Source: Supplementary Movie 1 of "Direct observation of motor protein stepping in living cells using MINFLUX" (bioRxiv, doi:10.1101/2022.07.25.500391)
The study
The authors develop MINFLUX, a super-resolution method, to track single fluorescently labelled kinesin-1 molecules, ATP-driven motors that bind microtubules, in fixed and living cells.

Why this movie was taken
It is a sample check on a standard widefield fluorescence microscope, not MINFLUX. The sample is a human osteosarcoma (U2OS) cell prepared for "motor-PAINT": it is permeabilised to extract its contents and gently fixed so that microtubules are preserved, then purified, fluorescently labelled kinesin is added with saturating ATP. The cell is therefore not alive. Grey signal is far-red fluorescence, which reports the labelled kinesin; no separate microtubule channel is shown. The caption calls the motor Halo-K560 (truncated human kinesin-1), but the methods describe a truncated Drosophila kinesin with a SNAP tag and JF646 dye for motor-PAINT, so the exact construct is unsure. Single panel, 500 frames, 50 ms exposure, clock from 0 to 24.95 s. Scale bar 10 µm.

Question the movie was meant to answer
How does the added kinesin behave in the prepared cell, where is it found, and does its position change over time?

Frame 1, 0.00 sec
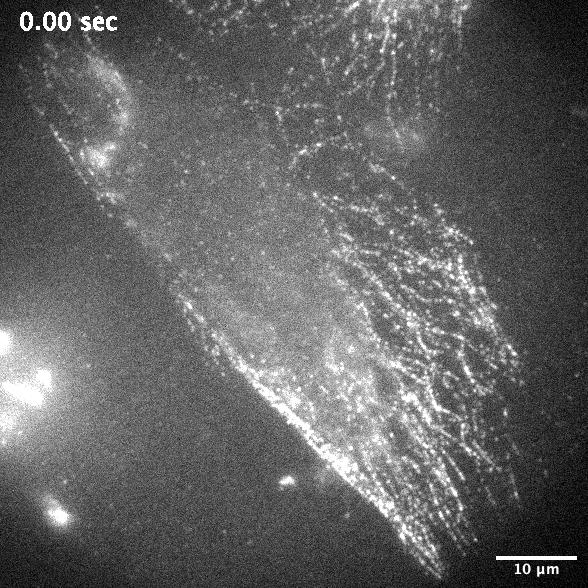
The permeabilised U2OS cell has lost its soluble contents and is no longer alive, but its gently fixed microtubules should still serve as tracks for the purified kinesin added to it. Kinesin-1 works as a dimer whose two heads step alternately along a protofilament, about 8 nm per ATP, toward the microtubule plus end. A truncated motor lacks the autoinhibitory tail and carries no cargo, so with saturating ATP it should land, walk and detach repeatedly; in other in vitro work such motors go several hundred nanometres to a micrometre or so per second. The experiment asks whether the added motors really do this on the preserved network.

The labelled kinesin is already bound: it sits as discrete puncta strung into curved, roughly parallel rows that fan toward the cell's broad edge and tapered tip, the layout expected of microtubules, although these are not labelled separately. The rows pack most densely along one long margin. The central body is hazier with few rows, probably out-of-focus motor around the thick nuclear region. Few puncta lie on the bare glass, so binding is largely confined to cells, including the neighbour. A single frame cannot separate walking motors from stuck ones, nor show which way the microtubules point.

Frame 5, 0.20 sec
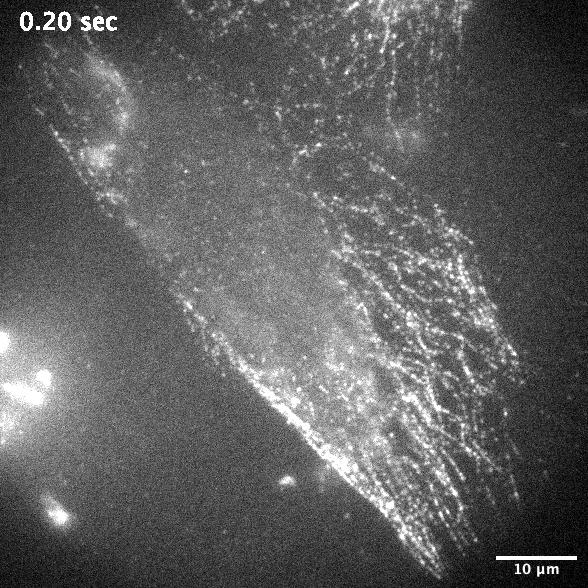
The kinesin stays bound to the same places over these 0.2 s: every row keeps its course, as expected if fixed microtubules hold the motors on static tracks. The puncta within the rows also keep their positions, and the small changes in their brightness are no more than frame-to-frame noise. No punctum makes a run.

That does not argue against walking. At the speeds known from other in vitro work, a motor would take a few dozen steps or less and cover only about 0.1 to 0.2 µm, less than the width of its own blurred spot. The clearest spots over the hazy central body were already there at the start, so none of them marks a motor that has clearly just landed. Stuck, slow and fast kinesin can only be separated over longer times.

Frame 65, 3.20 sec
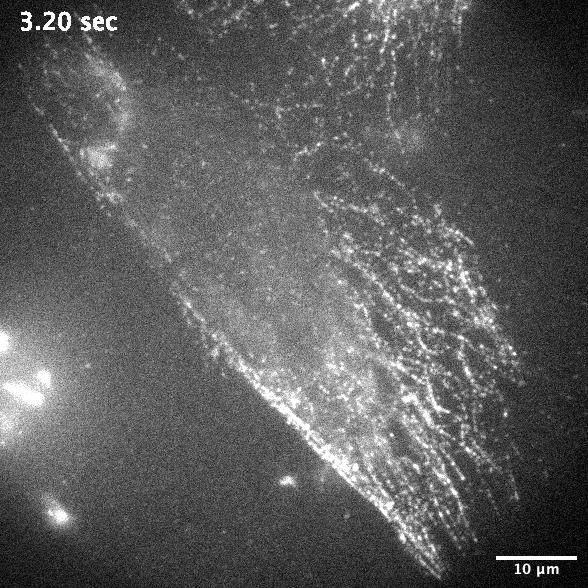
The kinesin is mostly holding on to its tracks, with a minority creeping along them. Over these 3 s about six in seven puncta can be followed without a break, and they shift by a median of only about 0.05 µm. In the published motor-PAINT assay the motors bind transiently and run hundreds of nanometres at about 750 nm/s (PMC5746200), so a motor walking like that would have covered about 2 µm or left. These motors are far slower and stay far longer.

The shifts are still directed. Of the 58 fan puncta that move more than 0.15 µm, 49 go along their rows toward the cell periphery. Kinesin-1 walks toward plus ends, so those ends probably point outward here. In the gap between the two cells, puncta on the left side of a small loop draw up toward its upper corner.

Over the central body one bright spot vanishes abruptly at about 0.4 s, fitting detachment, bleaching or blinking, while another stays throughout. Kinesin does not visibly pile up at the row ends. No fast runs stand out, although dim ones could be missed.

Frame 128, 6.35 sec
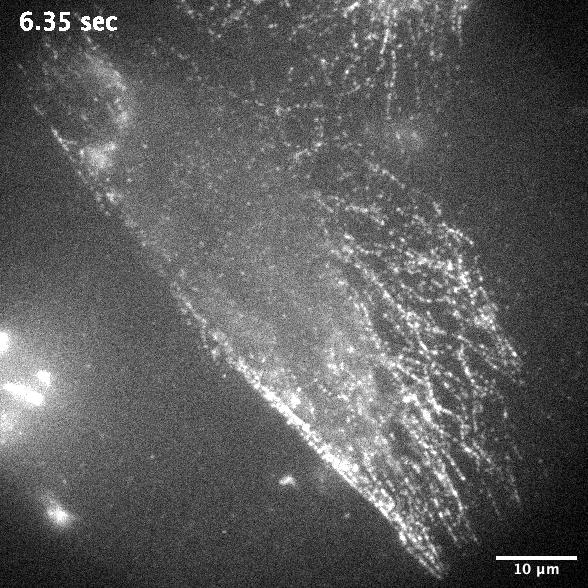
The kinesin keeps most of its positions while some motors advance slowly outward. Over these 3 s about four in five puncta are followed throughout, with a median shift of about 0.04 µm. Roughly a fifth are lost from view and a similar number appear, so arrivals and losses nearly balance, but this exchange is slow and the same long-bound motors make up most of the pattern.

Among the fan puncta that move more than 0.15 µm, 61 of 72 go toward the periphery. Along a short row between the small loop and the fan, one punctum that had hardly moved sets off and advances about 0.3 µm outward, while the next punctum ahead of it stays put. Motors on one track therefore do not move together, which rules out movement of the whole cell and suggests that each one pauses and starts on its own.

The loop and the long row in the neighbouring cell are about as well populated as at 3.20 s. The bright cluster in the inner fan persists, consistent with stalled motors or crossing tracks, and kinesin still does not build up at row ends.

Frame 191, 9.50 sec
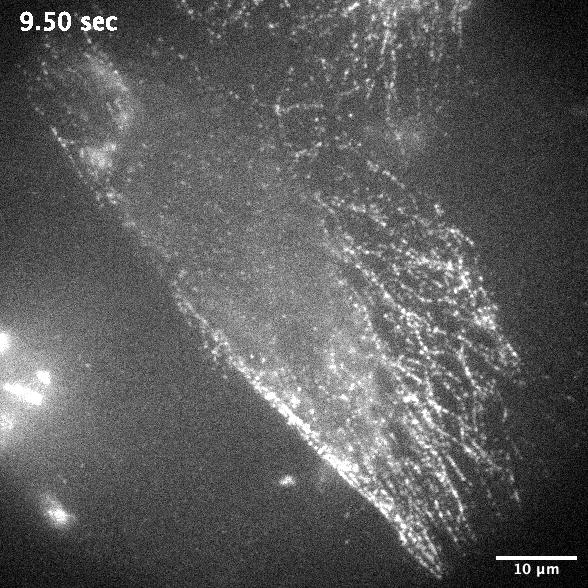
The kinesin advances in bursts separated by long pauses, on tracks that do not move. The punctum that set off along the short row between the loop and the fan goes on outward at roughly 0.2 µm/s, then halts at about 8 s and stays there. On the left side of the small loop, two puncta each advance about 0.4 µm toward the upper corner, where the signal now concentrates, so this side thins because its motors walk forward rather than because they all leave. The right side of the loop is unchanged.

Across the fan, 73 of the 86 puncta that shift more than 0.15 µm go toward the periphery, yet the median shift of all puncta is still only about 0.05 µm. Pausing is known for kinesin-1, and modelling shows that one inactive motor can hold up others behind it (PMC6139881). Crowding, material left on the microtubules or partly inactive motors could all act here, and the movie does not separate them.

The rows have kept their bends and approximate ends for 9.5 s. Live microtubules often grow, shrink or bend visibly in that time, so this supports effective fixation.

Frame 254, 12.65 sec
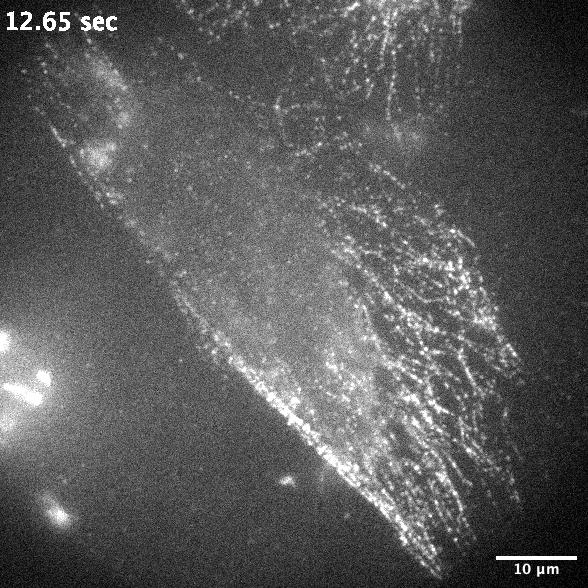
The kinesin continues its slow outward creep, and most motors seen at 9.50 s are still bound. About four in five puncta are followed across these 3 s, and 69 of the 84 fan puncta that move more than 0.15 µm go toward the periphery. One near the inner edge of the fan covers nearly 0.6 µm. The few that go the other way may lie on oppositely oriented microtubules, or may be neighbouring spots mistaken for one another.

In the gap between the cells, the left side of the small loop keeps the same low occupancy, with its upper corner still bright. The adjoining branch has lost almost a third of its signal since the start, gradually, as its motors move off, detach or bleach without being fully replaced.

In the main cell, the dense margin and the bright inner-fan cluster persist, and overall occupancy hardly changes. Row ends still show no clear build-up. Motors that reach an end therefore probably detach, or too few have arrived at these speeds to make a heap.

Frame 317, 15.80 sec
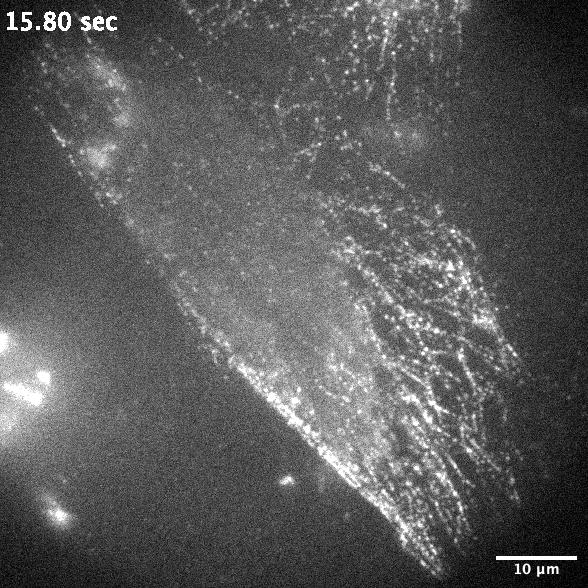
The kinesin keeps creeping outward in bursts, with little change in where it is found. One punctum near the broad edge, which had advanced only about 0.3 µm in the previous 12.6 s, now covers about 0.7 µm in 3 s. A motor that can stall for seconds and then walk on is neither dead nor simply stuck; something probably holds it back, such as a motor ahead, material on the microtubule or a passing inactive state. Of the fan puncta that move more than 0.15 µm, 61 of 69 go toward the periphery.

In the gap between the cells, a short side branch below the small loop fills clearly in these 3 s, so motors have landed on it or walked in and show a track that was faint before. The lower left side of the loop changes little.

In the main cell, the puncta hold their arrangement almost completely over half a second, as slow motors should. The bright inner-fan cluster persists, which fits stalled motors, perhaps where tracks meet. There is no build-up at row ends after almost 16 s.

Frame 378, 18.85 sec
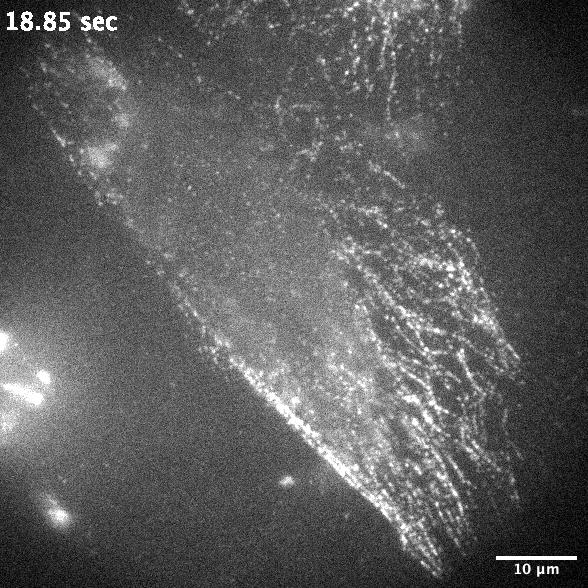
The kinesin shows its start-and-stop walking most plainly here. In the lower fan, a punctum that had moved only about 0.3 µm in 15.8 s now advances about 0.9 µm outward, and another in the upper fan covers about 0.8 µm. Such bursts reach about 0.3 µm/s, still below half of the 750 nm/s reported for motor-PAINT (PMC5746200). Most other puncta hardly shift, with a median of about 0.05 µm in 3 s.

Bright aggregates outside the cell hold their places, so stage drift does not explain the movement; the motors themselves move along the rows. In the fan, 62 of the 81 puncta that shift more than 0.15 µm go toward the periphery. Rows keep their curves and junctions, as preserved microtubules should.

In the gap between the cells, the adjoining branch is thinner than at the start, and the side branch that filled by 15.80 s stays loaded. Arrivals and losses remain slow and nearly equal, and row ends still show no clear build-up.

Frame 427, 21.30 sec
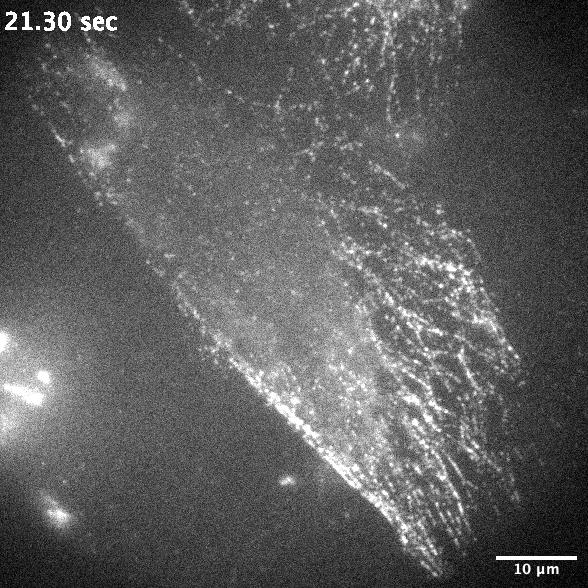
The kinesin goes on creeping outward on fixed tracks, with no change in its overall distribution. Along the upper broad edge, a punctum that had advanced about 0.6 µm in almost 19 s makes a burst of about 0.8 µm along its row. Of the fan puncta that shift more than 0.15 µm, 58 of 67 go toward the periphery, so outward walking is a steady property of this population rather than an occasional event.

In the gap between the cells, the sparse row running from the main cell's upper margin toward the small loop is as sparse as before, and the side branch below the loop remains loaded. In the fan, a forked row keeps its shape and stays well populated, so its motors mostly persist there, perhaps slowed where microtubules cross or bundle.

A punctum just beyond the visible end of the neighbour's long row brightens. It has been in that place since the start, so it is probably stalled or non-specifically caught motor, joined by another or coming into better focus, not one that has just walked off the end.

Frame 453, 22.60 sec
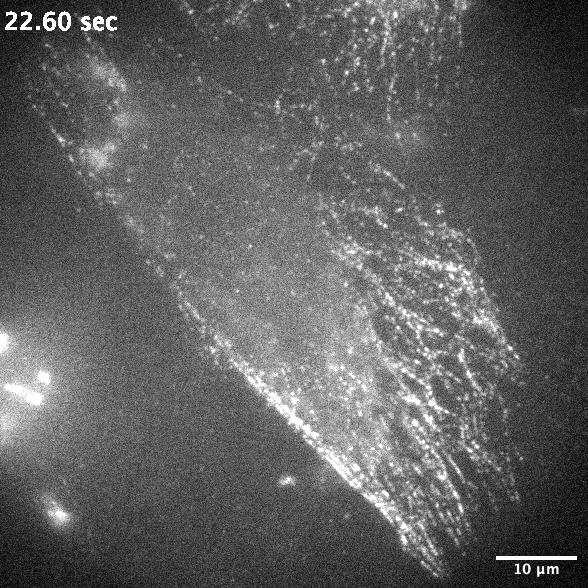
The kinesin barely rearranges in these 1.3 s: about nine in ten puncta are followed throughout, with a median shift of about 0.03 µm. Motors walking at 750 nm/s would have gone almost 1 µm. The few in the fan that do move more than 0.15 µm again go mainly toward the periphery, 32 of 37.

In the gap between the cells, the short side branch has lost about a quarter of its signal, so some motors have left, bleached or moved on. On the short row between the loop and the fan, a punctum that had advanced only about 0.1 µm in 21 s begins to move outward, so even very long stalls can end in walking. The lower left side of the loop is no fuller than before.

In the fan, the forked row and the short, steep row beside it keep their shape and remain loaded. The punctum beyond the neighbour's long row is still in the same place, as expected of stalled or caught motor.

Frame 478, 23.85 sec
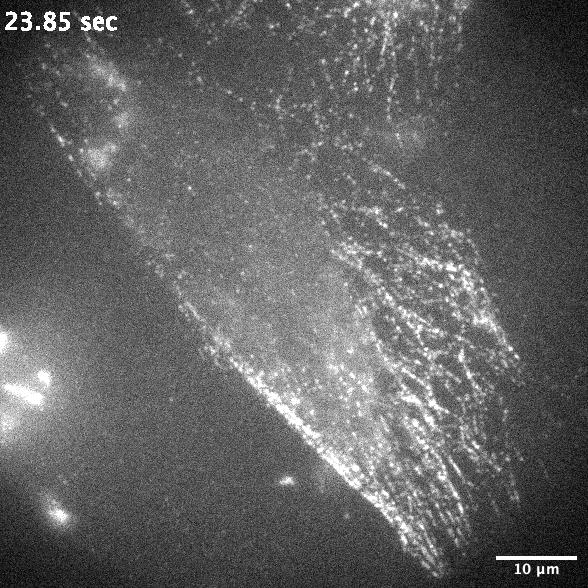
The kinesin is still creeping on a preserved network, and these 1.3 s bring no new phase. About nine in ten puncta are followed throughout, and 35 of the 42 fan puncta that shift more than 0.15 µm go toward the periphery. On the short row between the loop and the fan, the punctum that had just started to move goes on outward by almost 0.2 µm. The loop itself does not clearly change, and its sides show only small fluctuations in brightness.

Over the hazy central body, one spot stays in place throughout the interval, long enough for a freely walking motor to have moved visibly. Puncta over this region show little directed movement in general, so many here are probably stuck motor or dye caught on residual cell material, and not every punctum marks a working motor on a track. The bright inner-fan cluster and the fan's rows keep their layout.

Out-of-focus fluorescence is rising around the broad edge, so a brighter field here should not be read as more motor on the tracks.

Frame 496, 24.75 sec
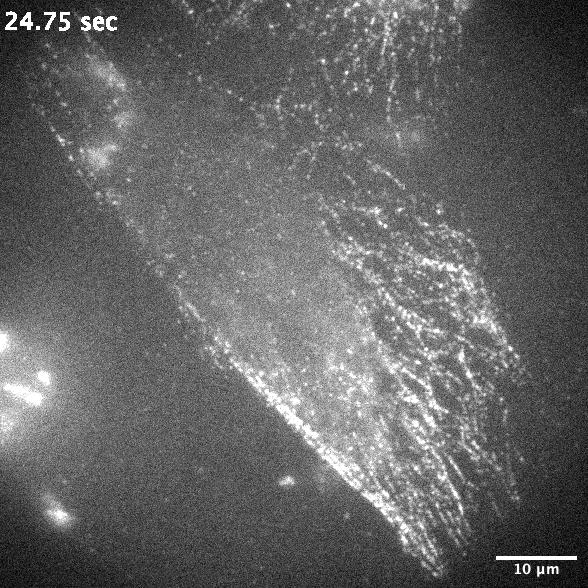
The kinesin ends the movie as it has been throughout, slowly advancing on tracks that do not move. In the last 0.9 s the loop between the cells keeps its pattern, and 25 of the 30 fan puncta that shift more than 0.15 µm go toward the periphery. Over the central body, the spot that had stayed in place at 23.85 s vanishes abruptly at about 24.7 s, fitting bleaching or detachment of stuck motor or dye.

Over 25 s, then, kinesin stays largely confined to the filamentous network and its members change slowly. At least a third of the puncta seen at the start are still followed. Of the fan puncta followed for 20 s or more, about half advance more than 0.3 µm, typically averaging 20 nm/s with bursts near 0.3 µm/s, and about a quarter move less than 0.15 µm. The movement is outward in the fan, outward toward the cell's opposite end and outward in the neighbour, so it cannot be drift. Since kinesin-1 walks toward plus ends, most of these microtubules probably have plus ends facing the periphery. Contrast of the puncta falls only about 7% in the fan, so losses are nearly matched by arrivals; the late general brightening around the broad edge is out-of-focus haze.

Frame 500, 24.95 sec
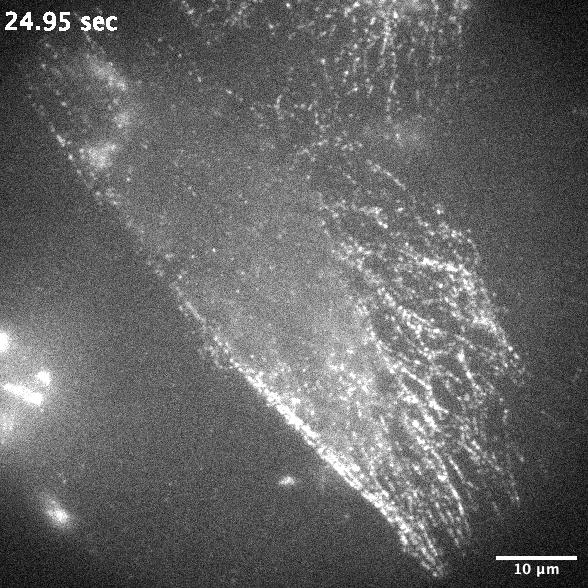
The kinesin shows no new behaviour in these last 0.2 s. The rows in the fan and the dense margin hold their paths and stay loaded, while the small brightness changes within them, including those on the small loop, are mostly no larger than frame-to-frame flicker. Even the fastest bursts of about 0.3 µm/s would carry a motor only about 0.06 µm in this time, well within its blurred spot, so this stillness says nothing against walking.

One spot over the hazy central body, absent at 24.75 s, becomes visible and lasts through the final few frames. It is probably a motor that has just landed, though dye blinking or a motor coming into focus would look the same. The movie therefore ends with long-bound kinesin still close to a steady state, joined by occasional new arrivals.

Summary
Purified kinesin-1 binds a filamentous network, most likely microtubules, preserved in a dead, permeabilised cell. From 0.00 s the motors form rows of puncta, densest in the fan and along one long margin, with few on bare glass. Most stay bound: about four in five puncta are followed across any 3 s, and at least a third from start to end. Many creep along their rows, typically averaging about 20 nm/s, with pauses of many seconds and bursts near 0.3 µm/s. Examples are a punctum between the small loop and the fan that walks from about 4 to 8 s and then halts, and one in the lower fan that hardly moves for 15.8 s and then covers about 0.9 µm by 18.85 s. Movement is mainly outward, in the fan, at the cell's opposite end and in the neighbour, so plus ends probably face the periphery. About a quarter of long-followed fan puncta hardly move. Arrivals roughly balance losses, with no build-up at row ends; the late brightening around the broad edge is out-of-focus haze.

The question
Answered in the main. Location: kinesin lies mostly on a filamentous network in both cells, in the same rows from 0.00 to 24.95 s, although its identity as microtubules is inferred. Position does change: some motors advance outward along fixed rows in every interval (61 of 72 moving fan puncta from 3.20 to 6.35 s, 58 of 67 from 18.85 to 21.30 s), while bright aggregates stay still and opposite ends of the cell show opposite directions, excluding drift. Behaviour: slow, interrupted, directed walking with long binding, plus a stuck fraction and slow exchange. This is unlike the transient runs at about 750 nm/s published for motor-PAINT (PMC5746200). Few if any bright fast runs occur; dim ones could be missed. Whether a punctum is one motor or several is unknown.

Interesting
First, the motors are some thirty times slower on average than published motor-PAINT kinesin despite nominally saturating ATP. Crowding could cause it, since one inactive motor can hold up those behind (PMC6139881); material left on the microtubules, damaged motors or less available ATP could too. Confidence in the slowness is high, in any cause low. Diluting labelled motor, replacing ATP and measuring speed against local density would separate them.

Second, the inner-fan cluster and forked row stay loaded for 25 s. Crossings or bundles may offer more binding sites or delay motors. Confidence is high that these sites stay loaded, low on the cause; tubulin co-labelling and dwell times at and away from junctions would help.

Third, the fan and long margin carry many motors, whereas the central body shows few rows and little directed movement. Kinesin-1 prefers stable microtubules, but in U2OS cells these lie mainly near the nucleus (PMC9998657), so that preference does not readily explain a peripheral pattern; focus and cell thickness may. Confidence is low; staining total and acetylated tubulin through focus, and normalising landings to microtubule length, would test it.

